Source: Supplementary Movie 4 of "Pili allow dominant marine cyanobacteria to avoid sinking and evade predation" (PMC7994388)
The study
The authors ask what type IV pili, long thin filaments on the cell surface, do in planktonic marine picocyanobacteria. In Synechococcus sp. WH7803 they replaced two pilin genes, pilA1 and pilE, with a gentamicin cassette, and compare this pili mutant with the wild type.

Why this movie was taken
It is an example of single-cell tracking in suspension; this file shows a mutant cell (labelled "Mutant"), and a companion movie shows a wild-type cell. Cells are unlabelled and imaged by dark field, so a cell is a blurred brighter spot on a background displayed in blue. The sample sat in a sealed glass capillary held vertically and was left to settle for 30–60 min before recording. The magenta circle appears to mark the tracked position; the line is the path so far, coloured by time from dark (start) through red to yellow or paler (end). Single panel; recorded at 1 frame per second; printed clock 1 to 119 s; scale bar 5 µm. The paper does not state the image orientation; top is presumably up.

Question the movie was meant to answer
How does a single suspended cell of the pili mutant move over about two minutes, and is there any net direction?

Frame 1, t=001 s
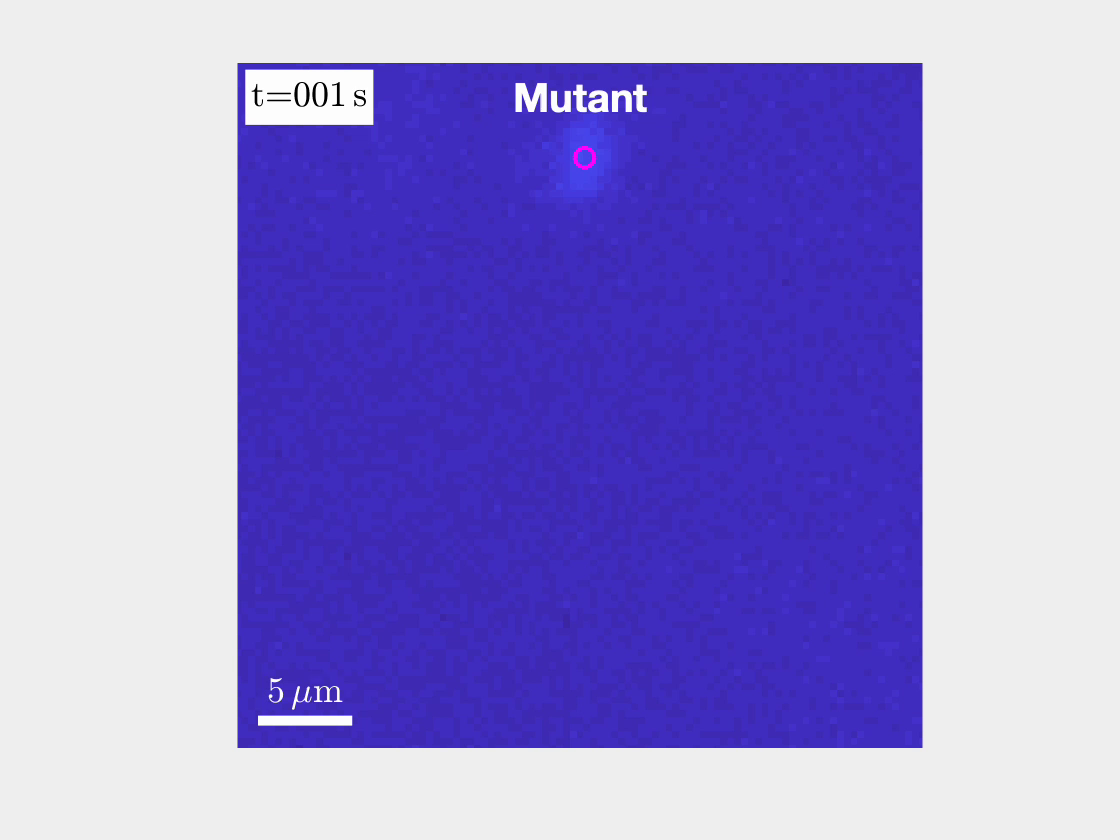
A single Synechococcus sp. WH7803 cell hangs in still seawater medium, with no track behind it yet, so this frame gives a starting position and no information on motion. Cells of this marine picocyanobacterium are roughly 1 µm across, and this strain is not known to swim. At that size viscosity dominates: water molecules jostle the cell into a random walk, while gravity pulls it down slowly if it is denser than the medium. A lone 1 µm sphere of typical density should sink only a few micrometres in two minutes. In a companion movie, however, suspended mutant cells, many of them elongated, descend at about 0.28 µm per second on average, whereas wild-type cells hardly descend. A typical mutant should thus fall some 30 µm in two minutes, against random wandering of up to about ten.

Wild-type cells can extend type IV pili, filaments assembled from pilin subunits, which are thought to add drag that keeps marine picocyanobacteria suspended (PMC12288463). This mutant has lost pilA1 and pilE, so the movie probes how a cell moves without them; the pili themselves would not be resolved here in either strain.

The cell lies near the top of the field, leaving most of the field below it. Its scattered light forms a faint halo several micrometres wide, longer vertically than sideways, which hints at an elongated body, but blur hides its true outline and division state.

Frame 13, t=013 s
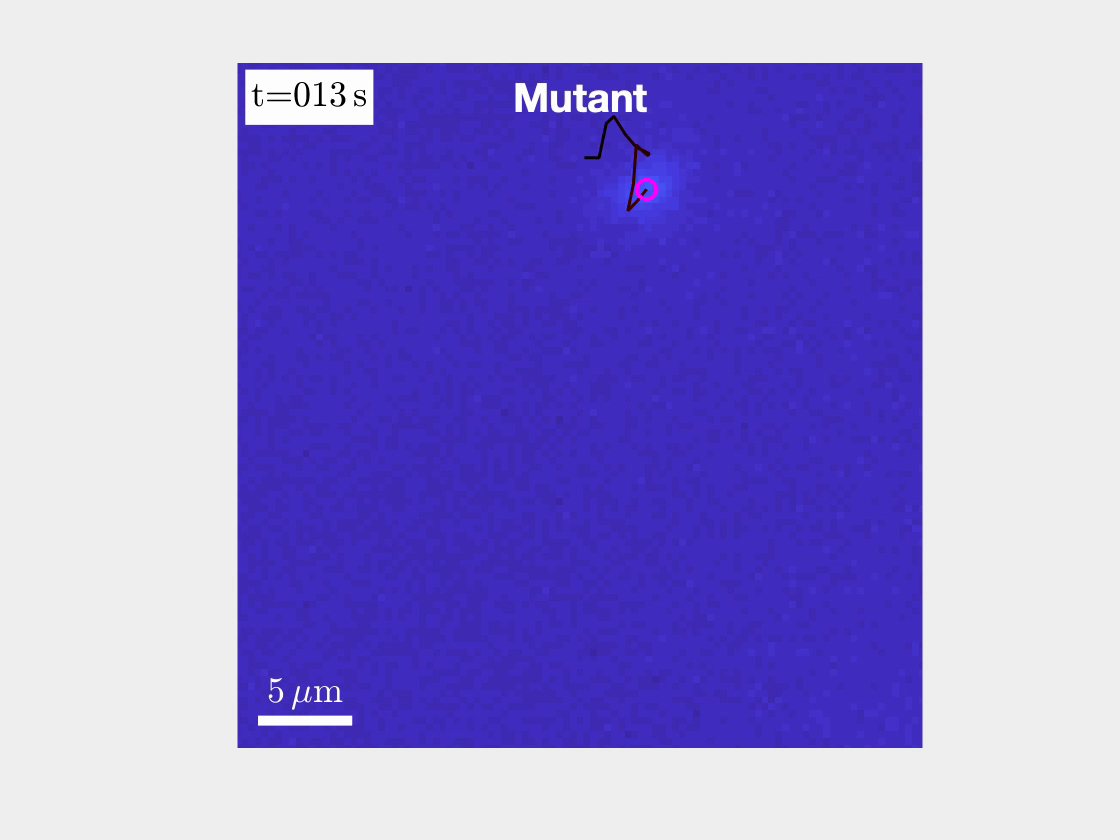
The cell is wandering, as a micrometre-sized body battered by water molecules should, and any sinking is still hidden. It first rises about 2 µm, then moves down and sideways, nearly pauses, and drops about 3 µm between 9 and 11 s before recovering about 1 µm upward by 13 s. Such reversals argue against steady swimming or gravity alone, since at this scale a cell has no inertia and each new kick redirects it.

After 12 s the cell lies about 3 µm sideways and 2 µm below its start. Free diffusion of a 1 µm sphere would give roughly 3 µm along each axis, so neither offset is evidence of direction; sinking at the rate I guessed would add less than 0.5 µm. The sharp drop is a large step for diffusion, but the blurred halo is located imprecisely, so its exact size is uncertain. A weak residual flow could also contribute.

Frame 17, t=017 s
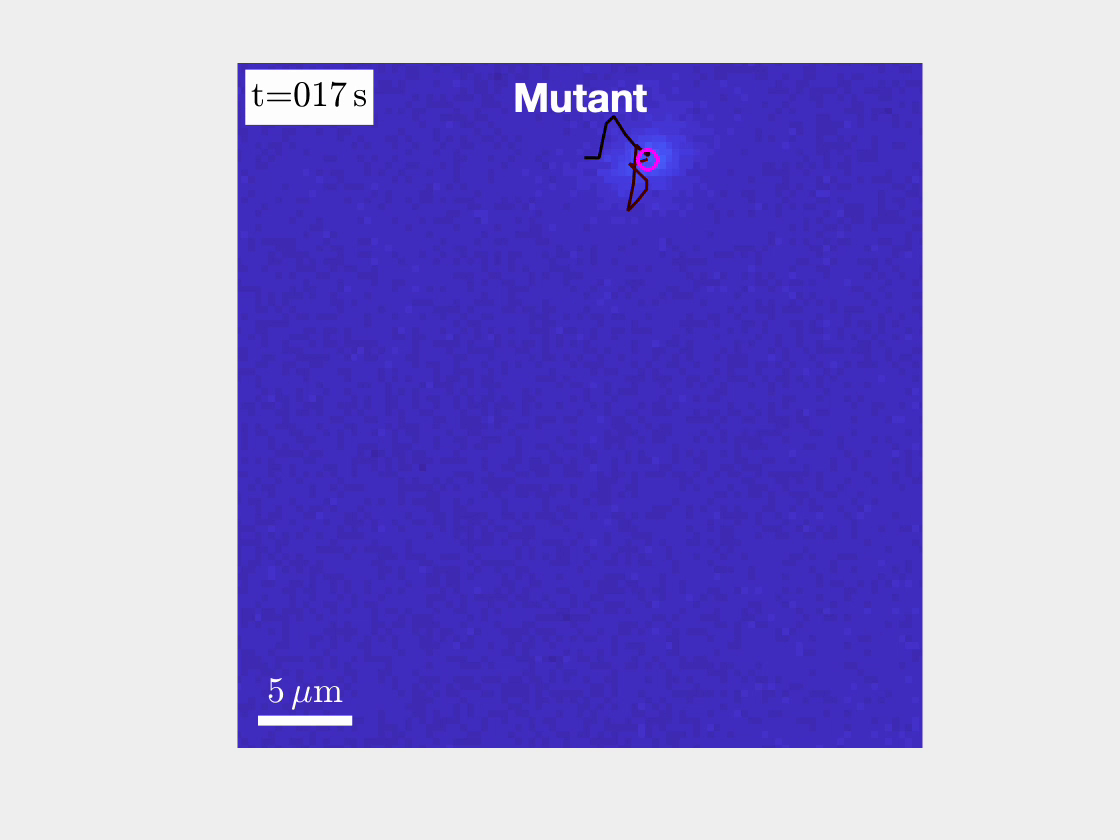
The cell has undone its earlier fall, which is what a random walk can do and a cell dominated by sinking would not. From 13 to 15 s it climbs about 1.4 µm, turning sideways toward its starting side as it goes. It then hardly moves for a second, and by 17 s has swung back about 1 µm the other way, ending slightly higher.

After 16 s the cell is at almost exactly its starting height, with only the sideways offset of about 3 µm left. The rise needs no swimming or buoyancy: steps of up to about 1.3 µm in a second fit thermal kicks on a 1 µm cell. This weakens any reading of the 9–11 s drop as the start of sinking. It does not rule sinking out, because at my guessed rate gravity would have added only about 0.5 µm so far, well below the scatter from diffusion.

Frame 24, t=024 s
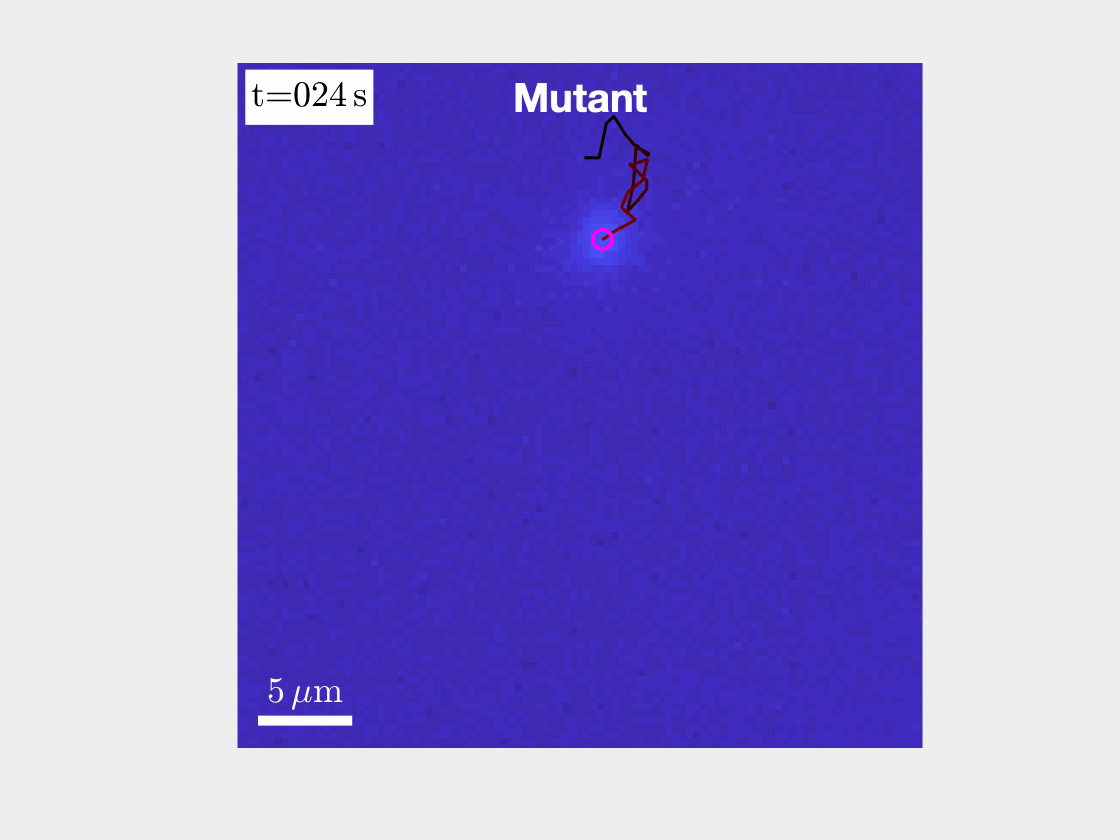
The cell is now falling below its starting height, in the most consistent downward run so far. It descends about 4.3 µm in 7 s, moving lower in nearly every second and pausing only at 22–23 s. It also zigzags sideways, ending about 2.4 µm back toward its starting side, as expected if water molecules are still kicking it.

The run averages about 0.6 µm per second, roughly twice the mean fall of suspended mutants in the companion movie. Sinking at that mean would supply nearly half of it, and a run of downward kicks could supply the rest. Slow convection in the capillary could add to it.

After 23 s the cell lies about 4.3 µm below and 1 µm to one side of its start. Its own steps so far imply random scatter of about 3.5 µm per axis in that time, so the net drop suggests downward drift without establishing it, and says nothing yet about the missing pili.

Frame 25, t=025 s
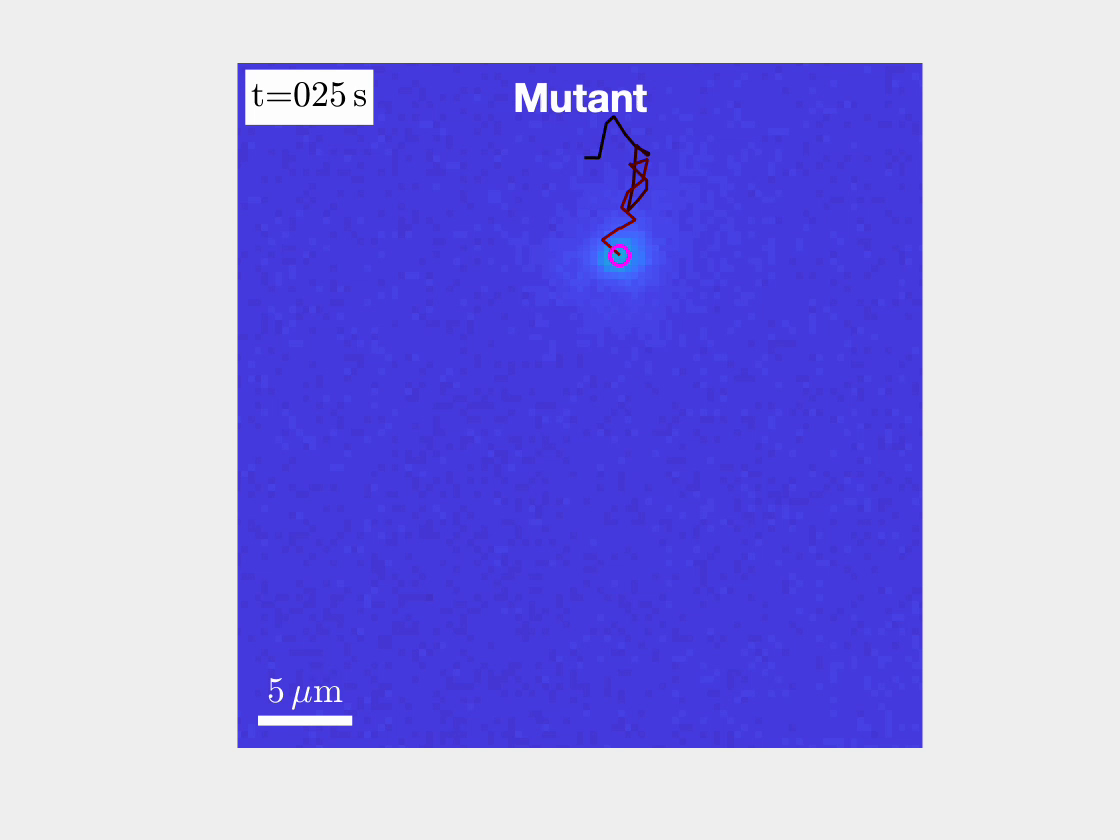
The cell keeps descending while its sideways motion reverses, which fits thermal kicks with perhaps a weak downward bias. In this one second it moves about 0.9 µm down and 0.9 µm sideways, undoing part of the swing toward its starting side. Each component is somewhat larger than this cell's usual one-second step of 0.6–0.8 µm, but well within a random walk, so this step needs no extra force.

The descent since 17 s is now about 5 µm in 8 s, more than twice the scatter its own steps predict. That favours some downward drift, but I picked out this run because it looked striking, which overstates its significance. After 24 s the net drop is about 5 µm, against about 3.5 µm expected from diffusion alone.

The cell's scattered light also becomes compact and much brighter, by more than the background does. An elongated cell turning nearly end-on would do this, as would wandering toward the focal plane; neither implies a physiological change.

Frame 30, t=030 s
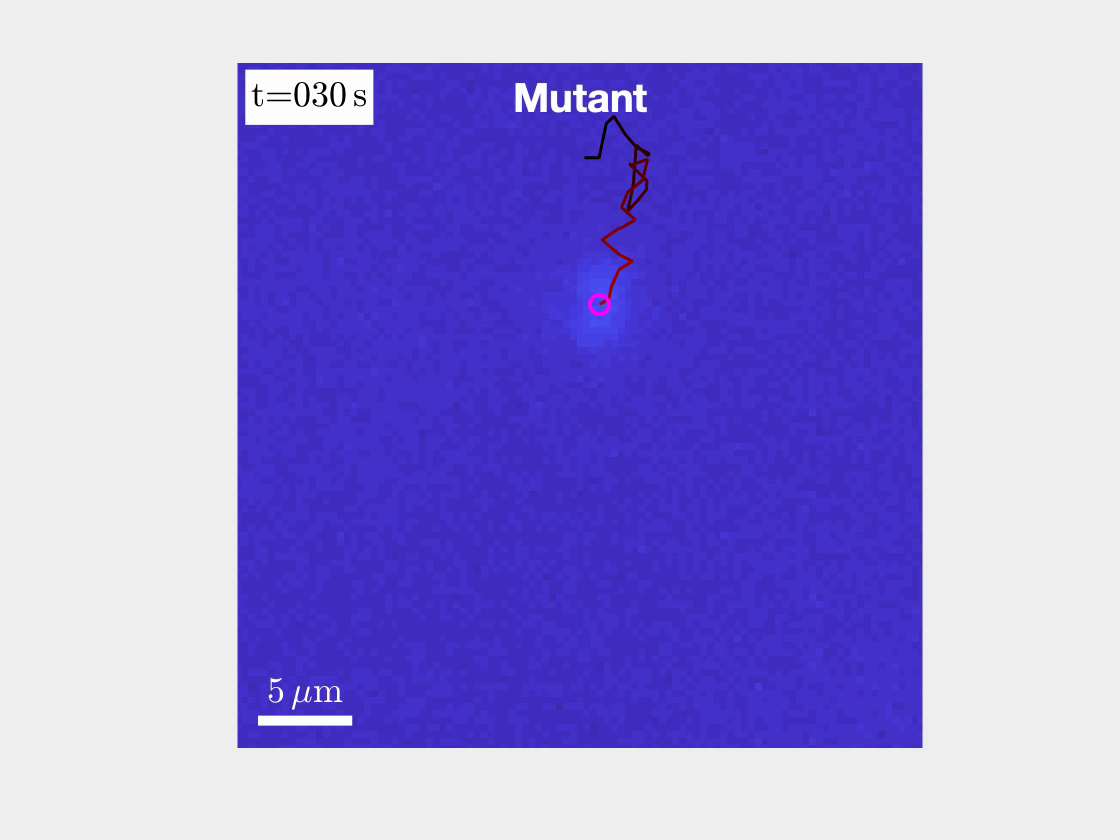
The cell keeps descending, and a downward bias is becoming more plausible. It moves lower every second from 25 to 30 s, by about 2.6 µm in all, while a brief sideways kick reverses and leaves it about 1 µm back toward its starting side.

After 29 s the net drop is about 8 µm, about twice the 4 µm of scatter its own steps predict, while the sideways offset is under 1 µm. That is suggestive rather than decisive for one cell. If it is real drift, it averages about 0.27 µm per second, the same as the mean fall of suspended mutants in the companion movie, so sinking is a realistic cause; slow flow in the capillary is not excluded.

The scattered light has dimmed and its halo has stretched, first obliquely and then vertically, as it also lay in the first seconds. An elongated or dividing cell turning back to a side-on view would do this; loss of focus may contribute, and the cell body itself remains unresolved.

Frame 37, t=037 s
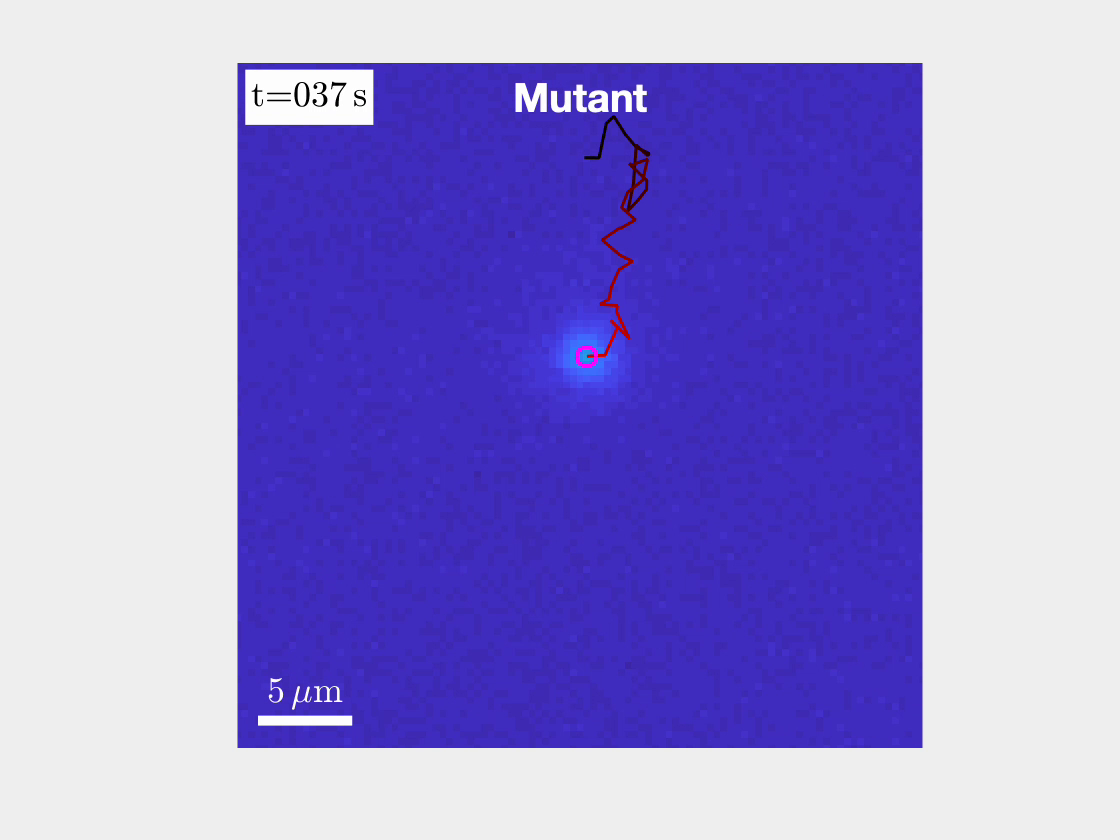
The cell goes on losing height in a stop-and-start way, as expected if thermal kicks ride on a weak downward bias. Over 7 s it ends about 2.8 µm lower: it falls roughly 1.4 µm between 32 and 33 s, climbs back about 0.9 µm in the next second, then drops about 1.5 µm from 35 to 36 s before stepping 1 µm sideways.

After 36 s the net fall is about 10.6 µm with almost no sideways offset, against about 4 µm of scatter on either axis predicted from its own steps. That is about two and a half times the expected scatter, so the case for drift is stronger. The average, about 0.3 µm per second, matches the fall of other mutants in suspension, although flow remains possible.

The halo changes from oblique to sideways-stretched to rounder while brightening and dimming. Its long axis reorients over a few seconds, the pace expected of an elongated or dividing cell about 2 µm long, so tumbling is the more likely cause, probably alongside focus changes.

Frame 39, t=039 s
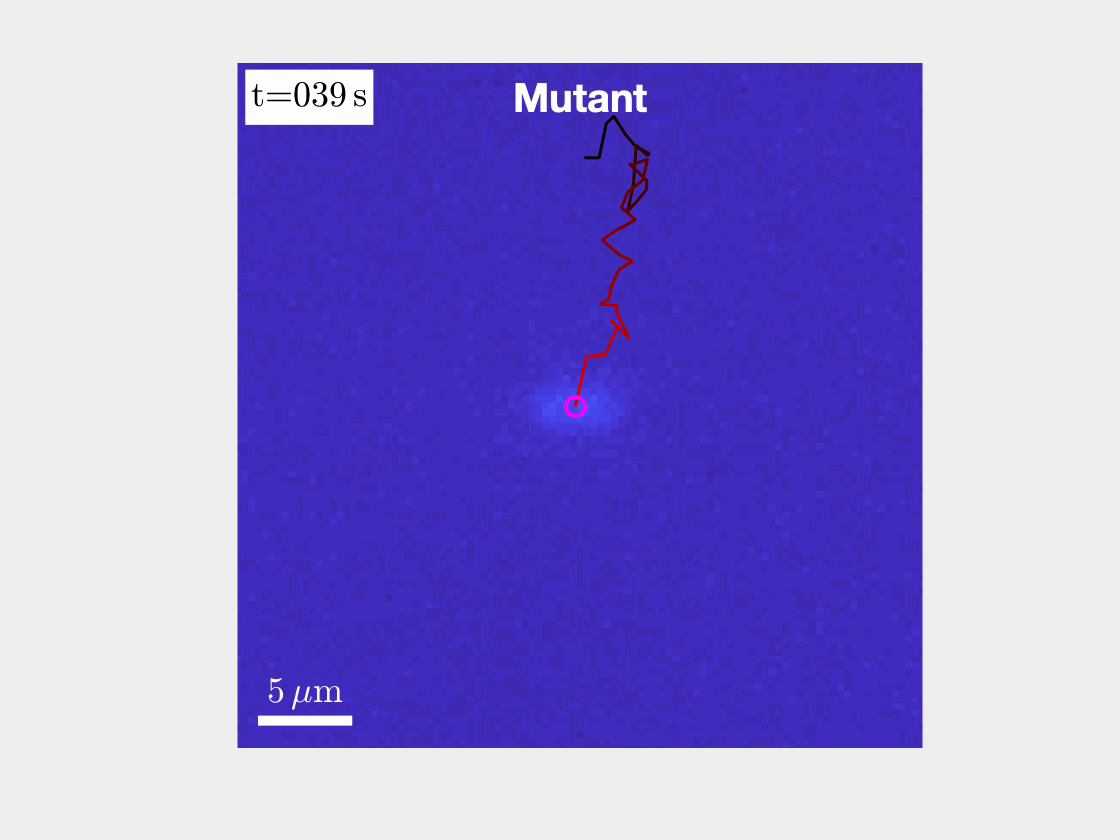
The cell makes another fast descent, so a downward bias under its random walk looks more likely. It drops about 1 µm between 37 and 38 s and about 1.7 µm in the next second, shifting only about 0.6 µm sideways in total. The second step is more than twice this cell's usual kick, though the changing halo could shift the tracked centre and exaggerate it.

After 38 s the cell lies about 13 µm below its start and only 0.5 µm to one side, whereas its own steps would typically scatter it about 4.4 µm along each axis. The vertical excess is now threefold, which chance alone would seldom give, though it is still one cell. The average, about 0.35 µm per second, is only a little above the mean fall of suspended mutants, so sinking can supply most of it; flow could still contribute.

The halo goes from round to oblique to stretched sideways, as a tumbling dividing cell or attached pair might. In the companion movie longer mutants fall faster than shorter ones, so such a body should sink faster than a lone 1 µm cell.

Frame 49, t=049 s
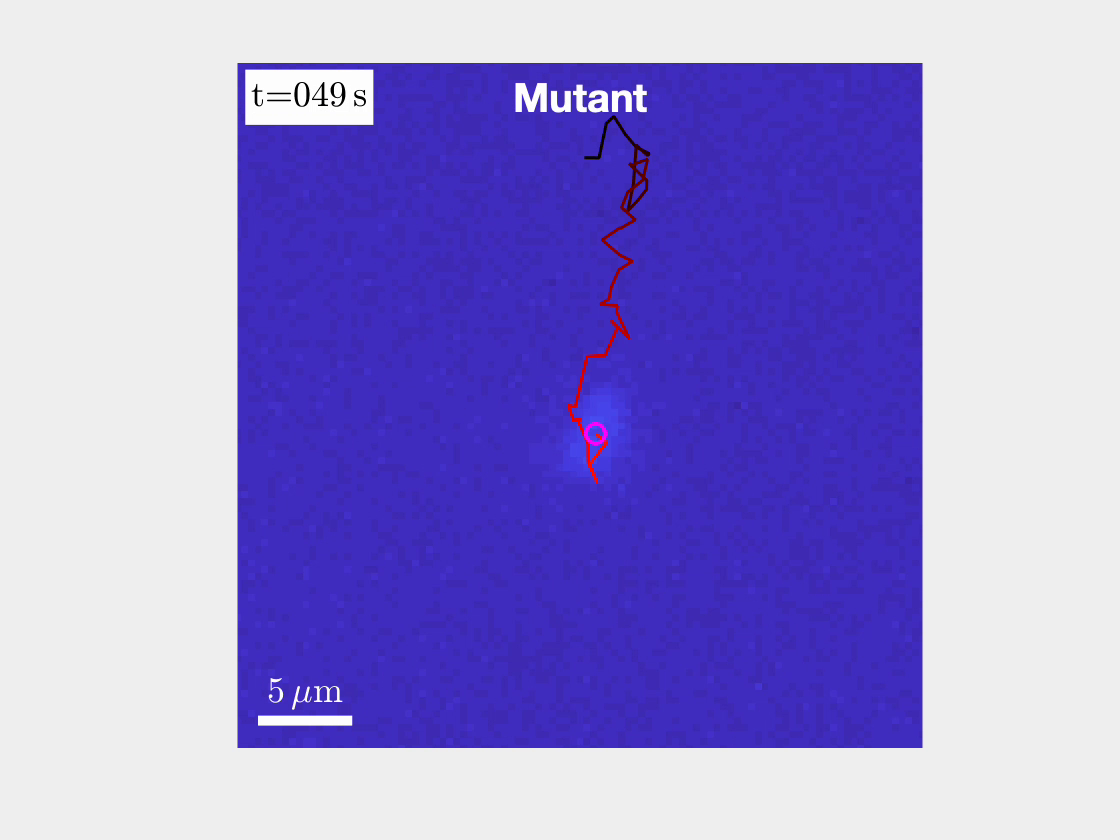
The cell's random walk briefly overrides its descent: after another fall it climbs back, so any downward pull remains weaker than thermal kicks over a few seconds. It drops only about 0.6 µm from 39 to 42 s, then about 3.5 µm by 46 s, before rising roughly 2.6 µm by 49 s. That climb is about twice the three-second scatter its own steps predict, a large but ordinary excursion in a long track, so it needs no swimming or buoyancy.

After 48 s the net fall is about 14.6 µm with 0.6 µm of sideways offset, against about 5 µm of scatter expected per axis. Drift remains likely, at about 0.3 µm per second.

The halo swings from sideways through oblique to nearly upright, becoming compact and brighter at 47 s. This supports a tumbling dividing cell or pair, probably near end-on at 47 s, though refocusing could contribute. The turn takes several seconds, as expected for a body of that length.

